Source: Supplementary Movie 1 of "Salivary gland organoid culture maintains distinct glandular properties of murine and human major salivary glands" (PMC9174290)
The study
The authors grow organoids in Matrigel from mouse and human major salivary glands (parotid, submandibular and sublingual), and test which cell types they contain and how they respond to neurotransmitter-type stimulants.

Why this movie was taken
It is one of three movies of human submandibular gland organoids, each with a different stimulant. Here the label CCh means carbachol, a cholinergic agonist (100 µM in the methods). The matching figure used organoids kept about 1 month in growth medium, then 3 days in differentiation medium; the movie's own culture times are not stated. Single panel, brightfield, with no fluorescent marker or stain; one organoid is in focus and other objects are out of focus. The methods say individual organoids were recorded for 1 h, starting immediately after the compound was added, in live cell imaging solution. The file has 91 frames; no clock is printed and the frame interval is not stated. Scale bar 100 µm.

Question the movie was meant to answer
Does the size or shape of the organoid change after carbachol is added, and if so, how and when?

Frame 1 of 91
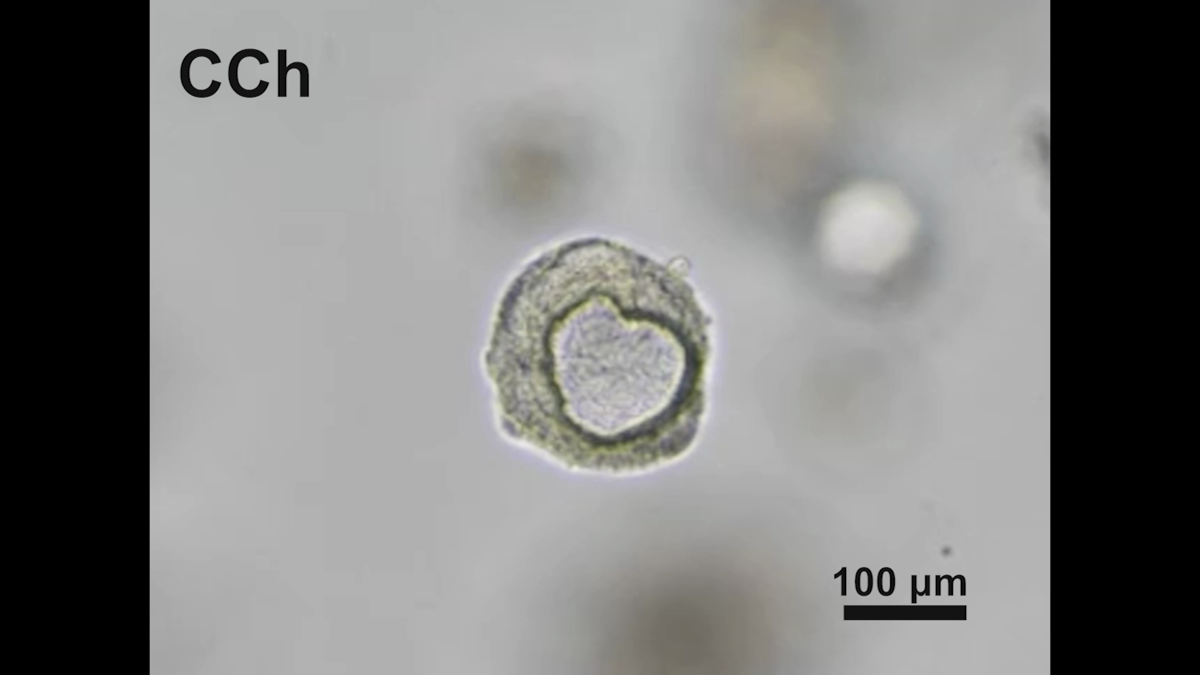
This human submandibular organoid is a closed epithelial shell around a fluid-filled lumen, about 190 µm across with a cavity of roughly 110 µm. The cells' basal sides face the Matrigel and bath, and their apical sides presumably face the cavity. The wall is uneven, some 50 µm thick on one side and under 25 µm on the other, so parts are probably several cells deep. An inward bulge of the thick wall makes the cavity heart-shaped, which suggests the lumen is not tightly inflated. A small bleb or loose cell clings to the outer edge.

In the gland, acetylcholine acts on M3 and M1 muscarinic receptors, and the IP3-driven calcium rise opens apical chloride channels (TMEM16A) and basolateral potassium channels. Chloride, then sodium and water (partly via aquaporin-5), move into the lumen. Carbachol mimics this signal. With no duct to drain it, secreted fluid should distend the cavity, stretch the wall and smooth the fold. Calcium could also contract actomyosin or shrink cells as they lose salt, so lumen and outer diameter must be judged together.

If recording began right after addition, as in the methods, this is close to the resting state. Brightfield cannot show which cells are acinar, ductal or myoepithelial, or whether calcium has risen.

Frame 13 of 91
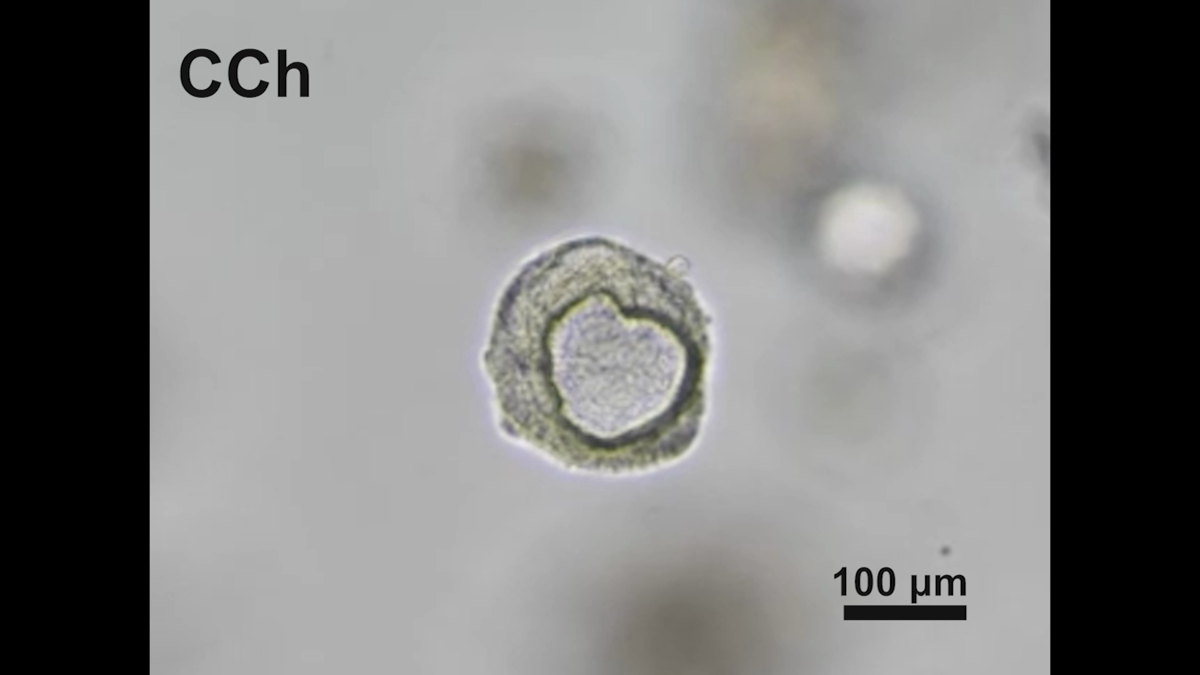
The organoid has begun to swell from within: its lumen has widened from about 106 to 109 µm, a small step but a steady one, visible from the first few frames. Treated as a sphere, the cavity has gained roughly 0.05–0.06 nL, about 9% of its volume. The outer diameter has grown by under 1%, while the inward fold still gives the cavity its heart shape.

That is the direction expected if the epithelium secretes salt and water into a cavity with no duct. In perfused rat submandibular glands, muscarinic stimulation gives a sharp transient phase of fluid secretion and then a sustained one (PMC6713442), so a prompt start fits receptor signalling. If the 91 frames span the full hour, about 8 minutes have passed, and the delay for carbachol to reach the cells through the gel has been short. The movie has no frames from before the drug, however, so growth that was already under way cannot be excluded. No contraction is seen, and the wall is not swelling as it would if the cells themselves were taking up water; whether calcium has risen cannot be read here.

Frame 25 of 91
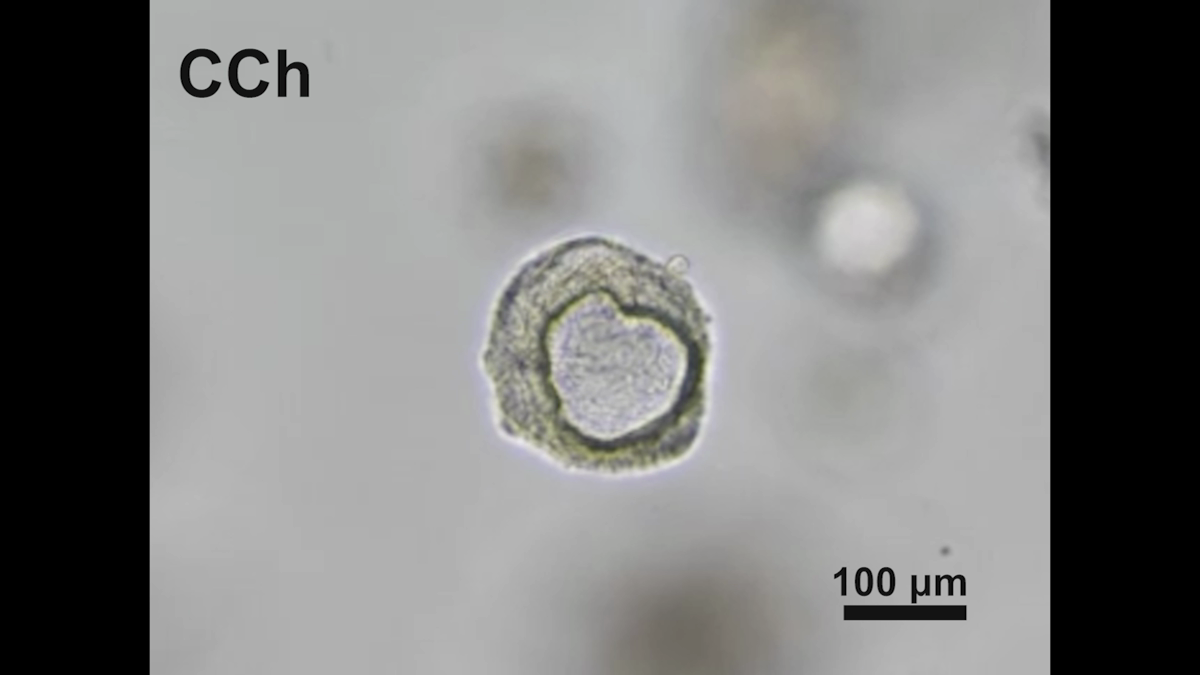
The lumen keeps filling at a steady pace and is now about 112 µm wide, roughly 6% more than at the start, which as a sphere is nearly a fifth more volume. The epithelium gives way mainly inward-out: the wall has thinned by about 1–3 µm on all sides, while the outer edge has grown by only about 1%. The inward fold is only slightly shallower, so the cavity is expanding as a whole rather than merely unfolding a slack wall.

A small outer change is what geometry predicts. The outer sphere holds about five times the volume of the cavity, so the same added fluid moves the outer edge far less than the lumen edge, and a wall of nearly constant cell volume must thin as it is spread over a larger cavity. Net fluid entry into the lumen is therefore the likeliest process. If the movie spans the full hour, about 16 minutes have passed, with no lag, sudden jump or recovery. Salt and water probably follow chloride into the cavity, though the brightfield view cannot show which channel opens or whether carbachol is the trigger.

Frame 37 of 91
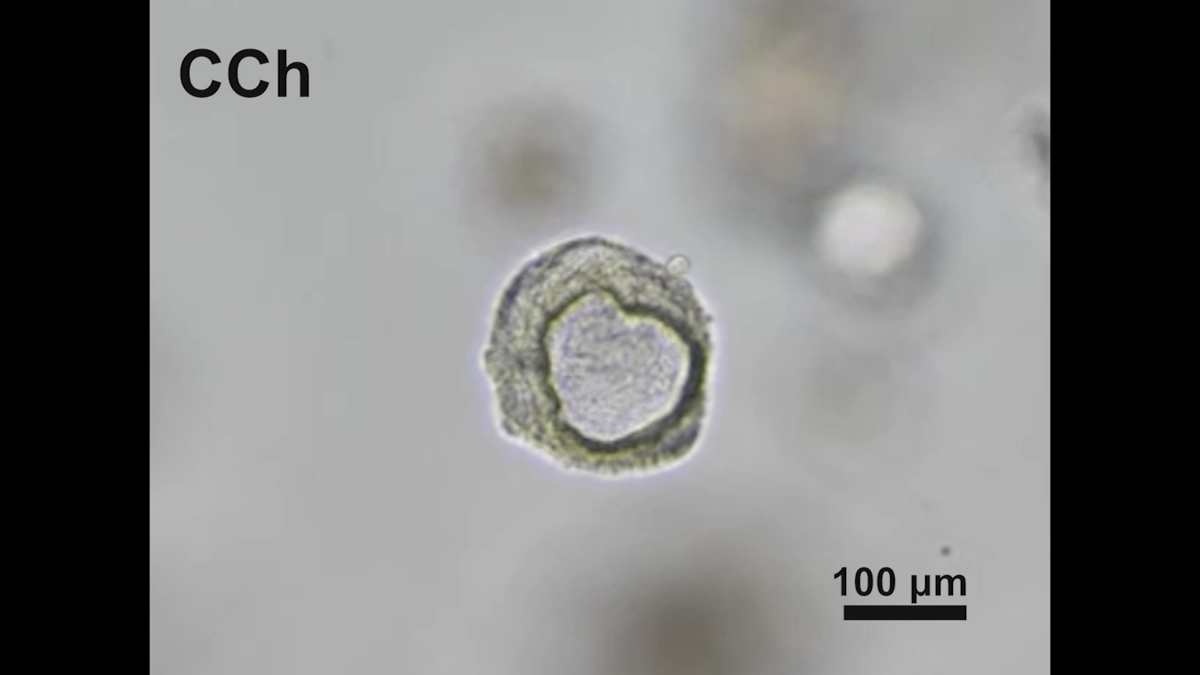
The organoid goes on swelling inwardly: its lumen has reached about 114–115 µm, some 8% wider than at the start, and its sphere-equivalent volume has risen by about a quarter. Epithelium on both the thick and the thin side continues to thin by a few micrometres in total, and the inward fold is about 1 µm shallower than it was. The rise is smooth, without a transient peak or a fall.

If the movie spans the full hour, about 24 minutes have passed and the cavity gains roughly 6 pL per minute. Native acinar cells can secrete close to their own volume each minute when stimulated (PMC12939591); set against about 2.5–2.7 nL of epithelium here, this net rate is only around 0.2% of the wall volume per minute. Few secreting cells, weak drive, or fluid leaking back between cells or being reabsorbed would each make retained fluid build up so slowly. A sustained muscarinic response needs calcium entry to refill the stores (PMC12939591), so the continued filling would fit a maintained signal, if carbachol is indeed driving it.

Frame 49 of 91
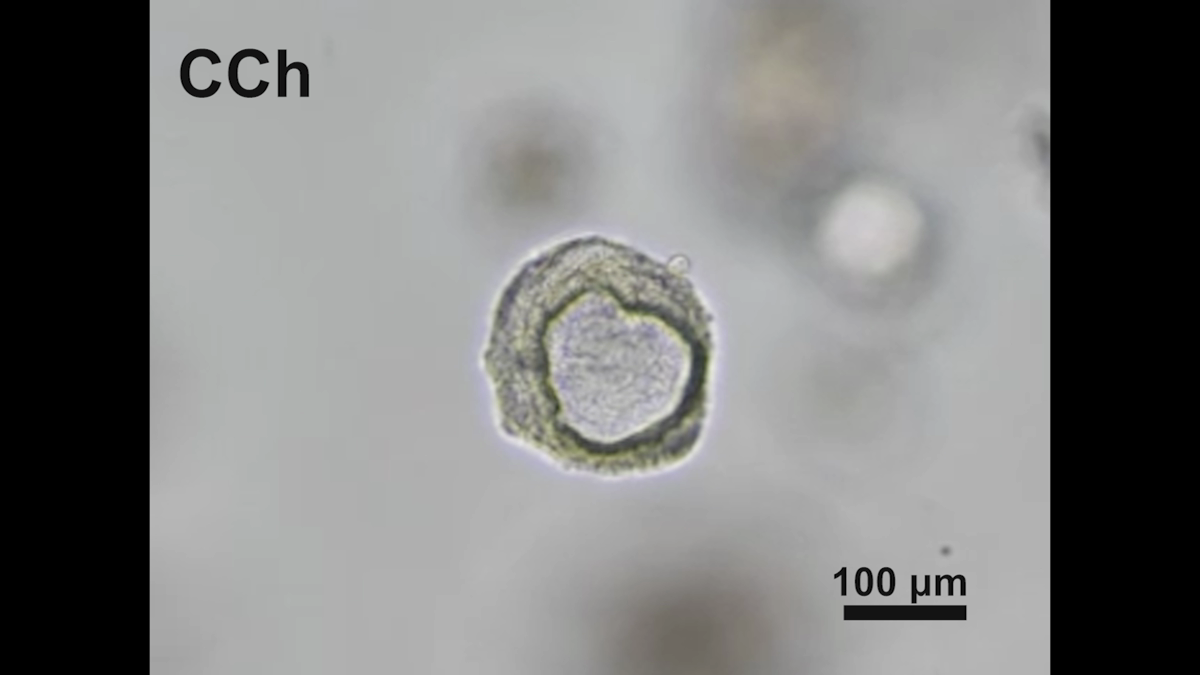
The lumen has now grown to about 117 µm, a tenth wider than at the start, and its sphere-equivalent volume has passed from about 0.62 to 0.84 nL. The outer diameter is only about 2% larger. The inward fold is opening, from nearly 9 µm deep at first to about 6 µm, as the wall on both sides of it moves outward.

The wall does not yield evenly. Next to the cavity's lower edge, on the thick side, a small ridge of epithelium stays put while its neighbours retreat, so that a second, sharper notch of about 4 µm has formed in the lumen outline. A stiffer or more firmly attached group of cells, or a fold in a wall several cells deep, could leave such a ridge; the unlabelled view cannot tell which.

If the movie spans the full hour, about 32 minutes have passed. A cavity that fills steadily without collapsing shows that the epithelium can hold fluid against some pressure, so the junctions between cells are probably largely closed.

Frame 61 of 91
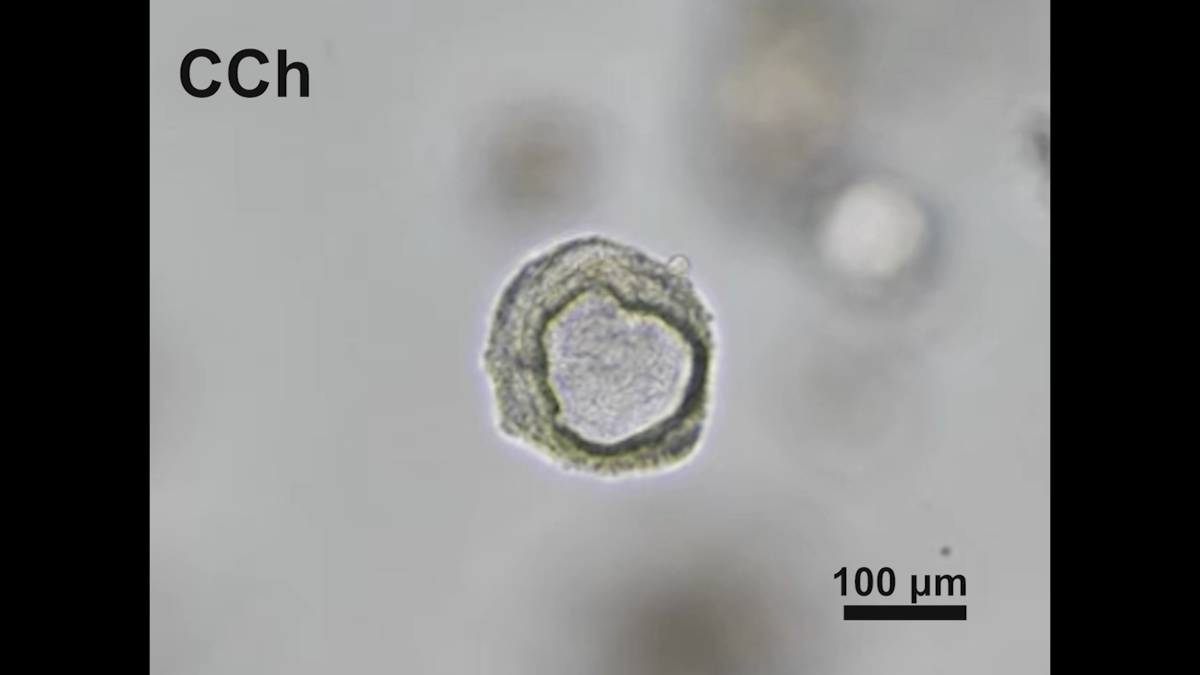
The organoid continues to swell, with the lumen near 119 µm, about 12% wider than at the start, and the outer edge about 2% wider. The thin wall is now about 15 µm across instead of 18 µm, and the thick wall is several micrometres thinner on its side, so the whole shell is being stretched rather than one weak patch bulging. The ridge at the cavity's lower edge stands out a little further, while the first fold is about as shallow as before.

If the movie spans the full hour, about 40 minutes have passed. Carbachol resists the cholinesterases that break down acetylcholine, so the stimulus should persist, and filling at nearly the same pace as before gives no sign that the receptors have fully desensitised. A wall made only of duct-like cells that behave as native ducts do, reabsorbing salt and passing little water (PMC12939591), would not readily explain net filling. Some cells probably secrete, whether acinar-like or ductal cells with secretory channels, but the movie cannot identify them.

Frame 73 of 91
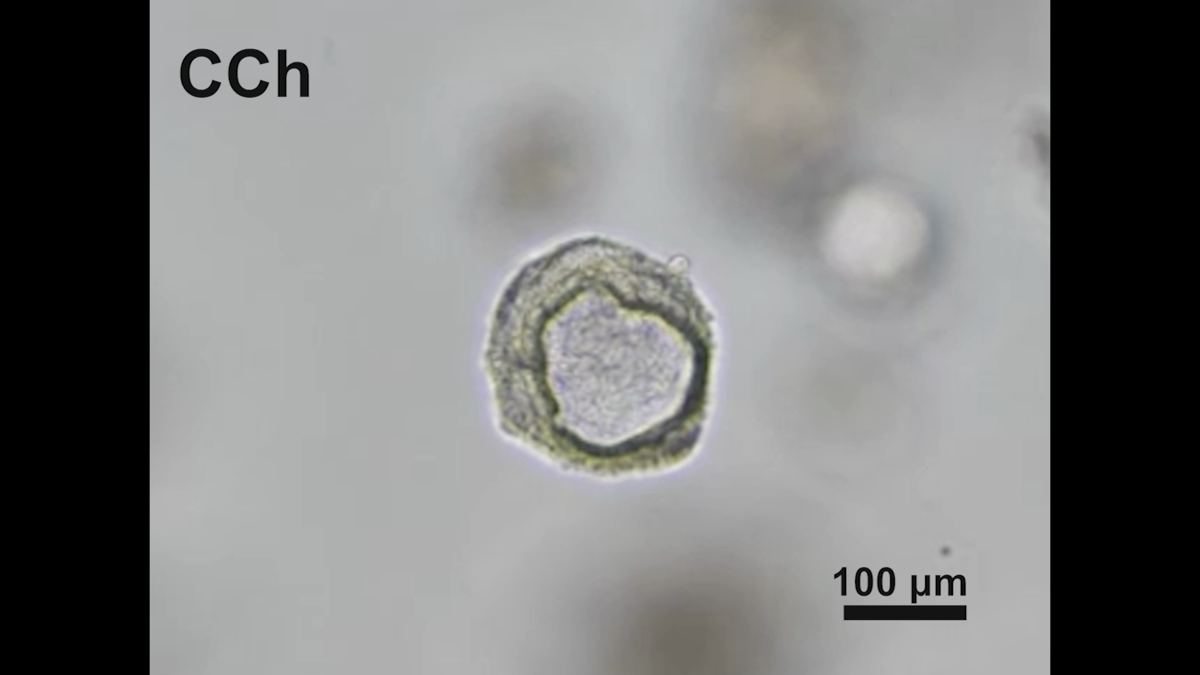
The lumen still widens, to about 120–121 µm, but the filling has begun to slow: over this interval the cavity gains roughly 3 pL per frame, against 4–5 pL per frame earlier. Its sphere-equivalent volume is now nearly half as large again as at the start, about 0.92 nL. The wall remains thinner all round and the first fold stays shallow.

If the movie spans the full hour, about 48 minutes have passed. Weaker signalling, a lower supply of chloride to the cells, or more leakage between cells as pressure rises could each slow the gain, and a stretched wall or the surrounding gel may resist further filling. The curve alone does not separate them.

No part of the outer edge pulls inward. Myoepithelial cells of native glands contract to expel saliva (PMC12939591), so here contractile cells are probably absent, few or unresponsive, although a weak squeeze could be hidden beneath the swelling.

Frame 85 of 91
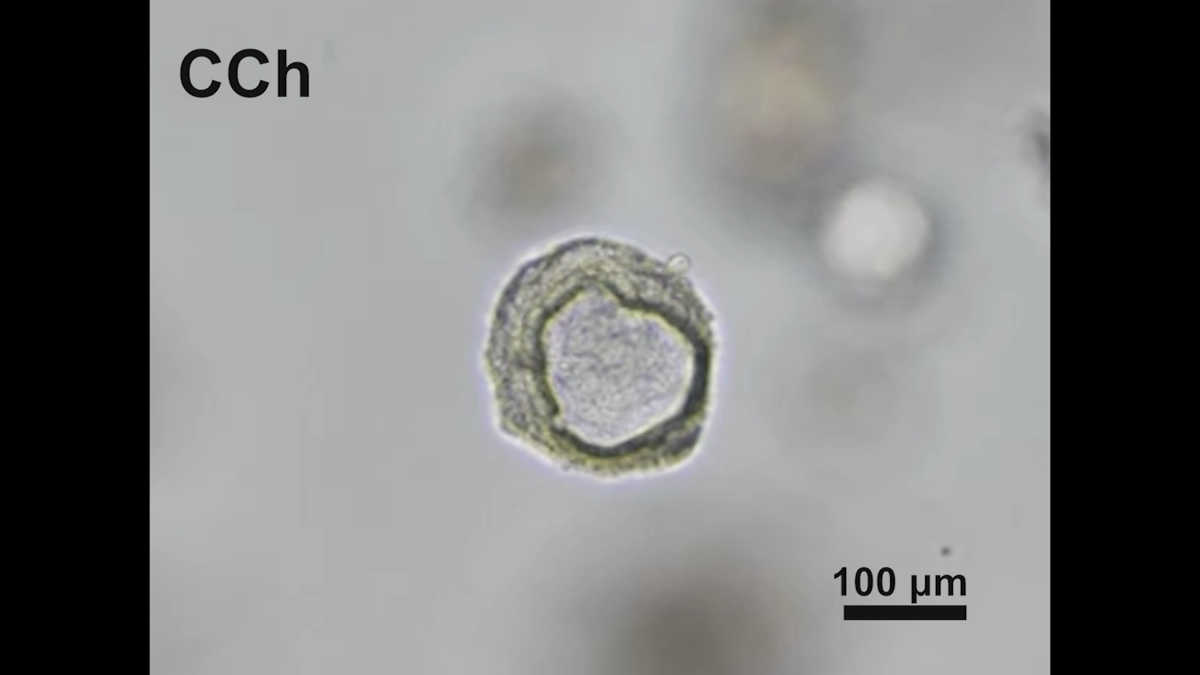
The organoid is still gaining luminal fluid, though more slowly: the lumen is about 122 µm wide, some 15% more than at the start, and adds about 2.6 pL per frame, close to half the fastest pace. The outer edge is about 2–3% wider. If the movie spans the full hour, about 56 minutes have passed, and no maximum has been reached.

A slow change of focus could imitate a wider cavity, and a neighbouring organoid, already out of focus, has become somewhat broader and fainter. Focus alone is a poor explanation for the organoid in view: its outer edge is as sharp as at the start, and a section reaching a wider level of the cavity would not thin the wall so gradually on every side. The small attached bleb has barely moved, so a large rotation is also unlikely. Growth along the viewing axis remains unseen, so the volumes assume a roughly spherical cavity.

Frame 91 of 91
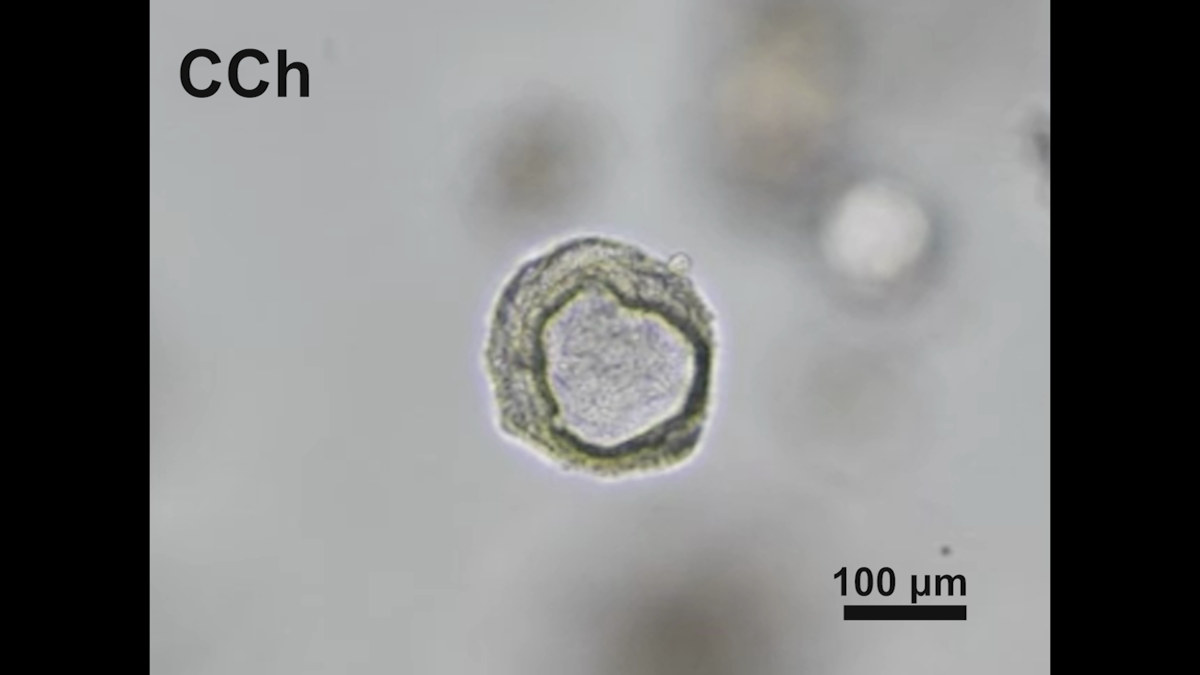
The organoid ends the recording swollen and still slowly filling, with a lumen of about 122–123 µm against 106 µm at the start. That is about 16% in width, a third in cross-section and, for a sphere, half in volume, from about 0.62 to 0.96 nL. The outer diameter has grown by 2–3%, the inward fold is about a third shallower, and the ridge at the cavity's lower edge remains.

The fluid appears to come mainly from outside. The organoid's total volume has risen by roughly 0.2–0.3 nL, most or all of the gain in the lumen, while the epithelium has kept its volume or lost a few per cent. Cells merely shrinking around the cavity would have left the outer edge where it was, and cells swelling with water would have thickened the wall.

Net secretion into a closed cavity is therefore the best reading, and carbachol its probable cause. Without an untreated organoid or frames from before the drug, the movie cannot prove that link, and one organoid cannot speak for the culture.

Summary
This organoid is a closed epithelial shell around a fluid-filled lumen. In the native gland, muscarinic receptors raise calcium, chloride channels open, and salt and water follow (PMC12939591); here any secreted fluid has no duct through which to drain.

The lumen enlarges steadily from the first frames, from about 106 µm across at frame 1 to 109 µm at frame 13, 112 µm at frame 25, 117 µm at frame 49, 121 µm at frame 73 and 122–123 µm at frame 91. As a sphere it gains about half its volume (0.62 to 0.96 nL). The wall thins on all sides, the inward fold becomes about a third shallower, and the outer diameter rises 2–3%. Filling slows to about half its fastest pace in the last third but does not stop. Net fluid secretion into the cavity is the likeliest cause. I saw no contraction, rupture or collapse.

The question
Largely answered for this organoid. It changes size and shape after carbachol: its lumen widens by about 16%, its wall thins and its fold opens, while its outer size grows modestly. The change is gradual, begins without a visible lag and is still continuing at the end. There is no sudden swelling.

The movie does not prove that carbachol caused this. It has no pre-stimulus period or untreated organoid, and the frame interval is unstated. Some focus drift is possible, since an out-of-focus neighbour shifts, broadens and fades, but the organoid's outer edge stays as sharp as at the start. It shows one organoid in one plane. In the paper's VIP movie, an organoid with lumens swells while a solid neighbour without a visible lumen keeps its size, so organoids of this kind can swell by filling their cavities; that movie is not a control for carbachol.

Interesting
First, the lumen gains much more width than the outer edge, yet the volumes nearly match. The lumen gains about 0.34 nL, which at constant wall volume would widen the outer edge by a little over 3%; the observed 2–3% means most or all of the fluid came from the bath, with at most a few per cent of wall volume lost. Moderate confidence; test with 3D imaging of membrane-labelled cells, with and without chloride-transport blockers.

Second, the wall yields unevenly. Both thick and thin sides thin, but a small ridge at the lower edge of the cavity stays behind from about frame 40 and forms a new notch. Stiffer cells, stronger attachment or a local fold could explain it. Low to moderate confidence; track labelled cells, then stain for acinar, ductal and myoepithelial markers.

Third, filling slows late. If the movie spans an hour, the net rate is only about 0.1–0.3% of wall volume per minute, far below native acini, which can secrete near their own volume per minute (PMC12939591). Few secreting cells, leakage, receptor desensitisation or wall tension could set the pace. Moderate confidence in the slowing, low in its cause; image calcium alongside lumen volume, add atropine midway, and compare with vehicle-treated organoids.

